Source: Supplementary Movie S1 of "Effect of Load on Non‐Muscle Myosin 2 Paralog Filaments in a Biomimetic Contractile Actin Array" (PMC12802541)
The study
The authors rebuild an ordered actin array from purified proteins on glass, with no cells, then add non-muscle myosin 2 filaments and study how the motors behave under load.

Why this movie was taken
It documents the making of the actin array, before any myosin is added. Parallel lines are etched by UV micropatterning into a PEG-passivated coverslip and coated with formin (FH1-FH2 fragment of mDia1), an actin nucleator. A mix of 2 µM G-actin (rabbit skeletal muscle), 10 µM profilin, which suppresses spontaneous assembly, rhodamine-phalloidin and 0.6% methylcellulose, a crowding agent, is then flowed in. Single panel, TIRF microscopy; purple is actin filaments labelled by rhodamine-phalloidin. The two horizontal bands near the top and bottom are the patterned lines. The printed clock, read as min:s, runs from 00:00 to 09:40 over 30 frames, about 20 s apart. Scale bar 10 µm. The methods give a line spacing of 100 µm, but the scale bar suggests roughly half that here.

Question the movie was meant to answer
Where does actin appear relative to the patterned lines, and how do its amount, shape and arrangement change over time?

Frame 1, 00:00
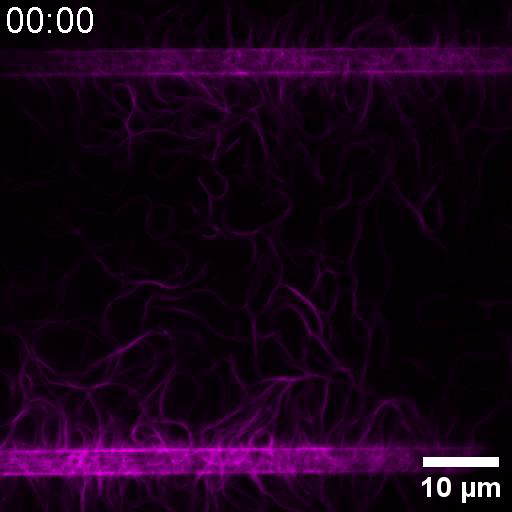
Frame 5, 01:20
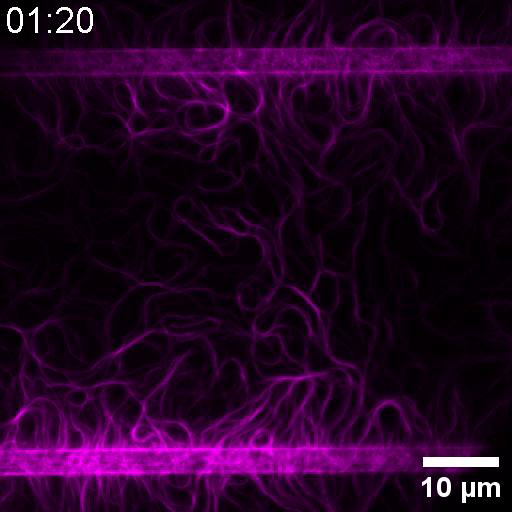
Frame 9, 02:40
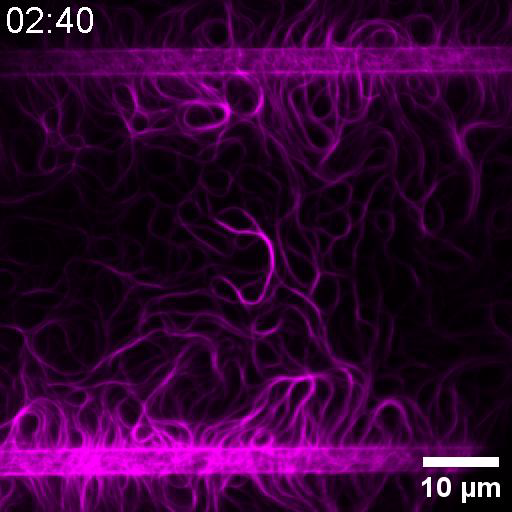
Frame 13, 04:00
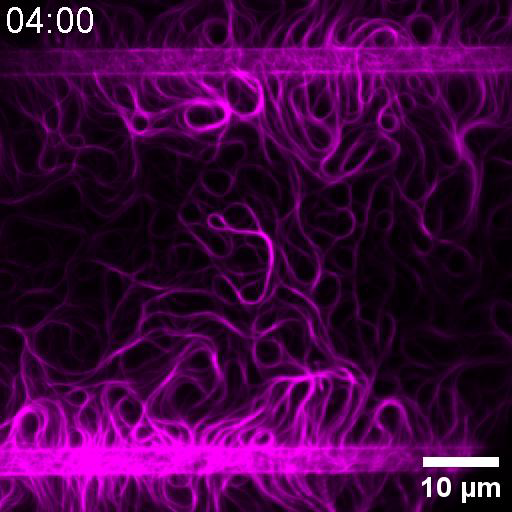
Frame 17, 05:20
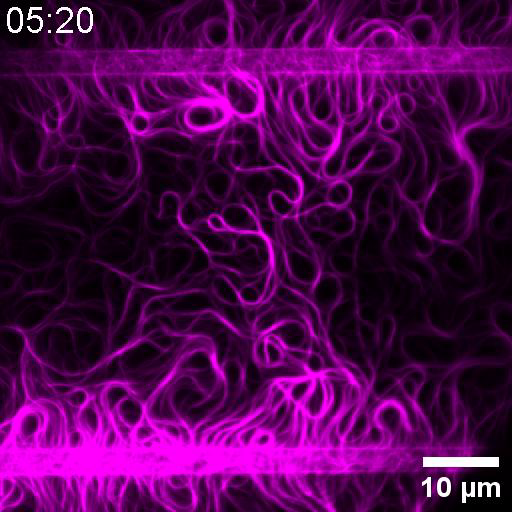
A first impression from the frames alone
An arch with both feet at the formin line thickens for the whole movie but hardly rises. In the frames, a faint arch about 6 µm wide is present at 00:00. It becomes a thick, ring-like bundle by 09:40, while its apex stays at nearly the same distance from the line. If tethered formin fed either foot at the rate used in the notes (about 5 µm per 20 s), the arch should gain far more contour than its size allows. Inference: its filaments may be stalled, may not be formin-fed, may pass their length into other structures, or may be thickened only by recruited neighbours. This challenges the running explanation that steady insertion feeds slack into held loops, and it suggests that much of the thickening is lateral recruitment.

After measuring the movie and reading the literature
Actin arch brightens but keeps its height
One small arch of actin beside a filament-making line brightens at about the same pace as its surroundings for ten minutes while its crown stays at the same height, which does not by itself show that its filaments have stopped growing.

The arch is there from the first frame and does not rise. In the one arch measured, over 30 of 30 frames, the crown stays 5.4-5.8 µm above the line, the route between hand-fixed ends stays near 11.2 µm, and template tracking finds at most 2 px of movement.

The decisive tests of mechanism are missing. Nothing marks where actin enters this arch, and no filament inside it was followed. Cause is therefore untested.

'Thickens' is only partly right. Width stays near 1.0 µm from frame 3 to frame 16, then grows as the display saturates. Clipping at the measured brightening predicts about 1.5 of the final 1.7 µm. A small real widening, from about frame 17, may remain. The firm change is brightness: about 3.6-fold by frame 14, as in the whole gap, although the nearby line itself rises only 1.8-fold. The reader also missed remodelling of the left limb, where an inner branch overtakes the old leg at frames 10-15. With clipping, this gives the late ring look.

A constant height does not imply stalled or unfed filaments. Feeding at a foot must lengthen the arch only if both ends of the same filaments are held; a free pointed end could slide along the bundle and out over the other side. This is inference. Near-line patches in both fans have a median outward displacement of zero in all 8 comparisons, though up to 14% did move outward, and such tracking cannot see sliding. Two bright stretches of about 7 µm appeared within 20 s in one mid-gap region; they may be gliding tips or bundles settling onto the glass. Lateral recruitment keeps about one chance in four, helped by the new inner branch and the residual widening, and opposed by the flat width before saturation and a neighbour that stays separate.

The paper reports loops from overcrowding and bundling by methylcellulose, and Fig. 1A shows arches and a ring brightening almost in place in a second field, but I found no measurement of it. Methylcellulose bundling, shape control in patterned actin and reptation in actin networks are known. Three other movies opened start after myosin is added and cannot test the finding.

What remains is a modest, single-arch measurement: brightness rises while shape holds. It challenges neither feeding by formin nor the slack explanation in held loops, and it does not establish lateral recruitment.

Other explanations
(1) Lateral recruitment as the main source, about 25%. For: inner left branch becomes dominant by frames 10-15; 0.1-0.2 µm of late widening beyond clipping; background outside the apex doubles at frame 17. Against: width is flat over frames 3-16 while brightness more than doubles, and the outer strand stays separate. Packing below the resolution is not excluded.
(2) Stalled or formin-free arch filaments, about 10%. Neither shown nor excluded; shape cannot separate it from sliding.
(3) Serial replacement by new arches, about 5%. Against: apex centroid continuous within about 0.3 µm. For: the left leg is rerouted.
(4) Length hidden in coils within the wall, about 5%. No turns can be resolved; the ring in Fig. 1A makes it conceivable.
(5) Display effects. Clipping gives most of the late width but not the 3.6-fold rise before saturation. Delayed phalloidin labelling or approach to the glass could contribute to brightness; neither could be tested.

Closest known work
Nearest: PMC12802541 (source, opened in part): same assay, reports loops and bundling and pictures bright, stable arches. Left as new: only the measurement that one arch keeps its height while brightening with the field.
PMC4446331 (opened, passages): patterned actin growth with simulation; sterics and bundle rigidity set organisation; no fixed-arch measurement.
PMC2443286 (opened, passages): methylcellulose bundles F-actin from 0.2%; no formin lines or arches.
PMC8879693 (opened, passages): reptation in F-actin networks, using DNA-nanotube tracers, not growing actin.
PMC5969902 (opened, passages): surface-anchored mDia1 elongates filaments and detaches under tension; single filaments in flow.
PMC5698482 (search abstract only): mDia1 polymerisation senses force and torque.

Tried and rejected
Checks failed on an import and were rerun. My first draft said clipping fully explained the late width; it used gains of 3-3.5, above the roughly 2.4-fold brightening of the gap, and is corrected here. Row y=430 alternates between old leg and inner branch, so foot spacing was not used as a trend. Patch tracking is kept only for static shape: mid-gap patches moved 4 px or more in 36-50% of cases up to frame 14, which shows that the method can find motion, but with fewer good matches (48-60 of 76). The new-length metric also returns 4.4 and 7.9 µm in the arch at frames 15 and 17 at a lower threshold, where brightening crosses it, so it cannot prove sliding.

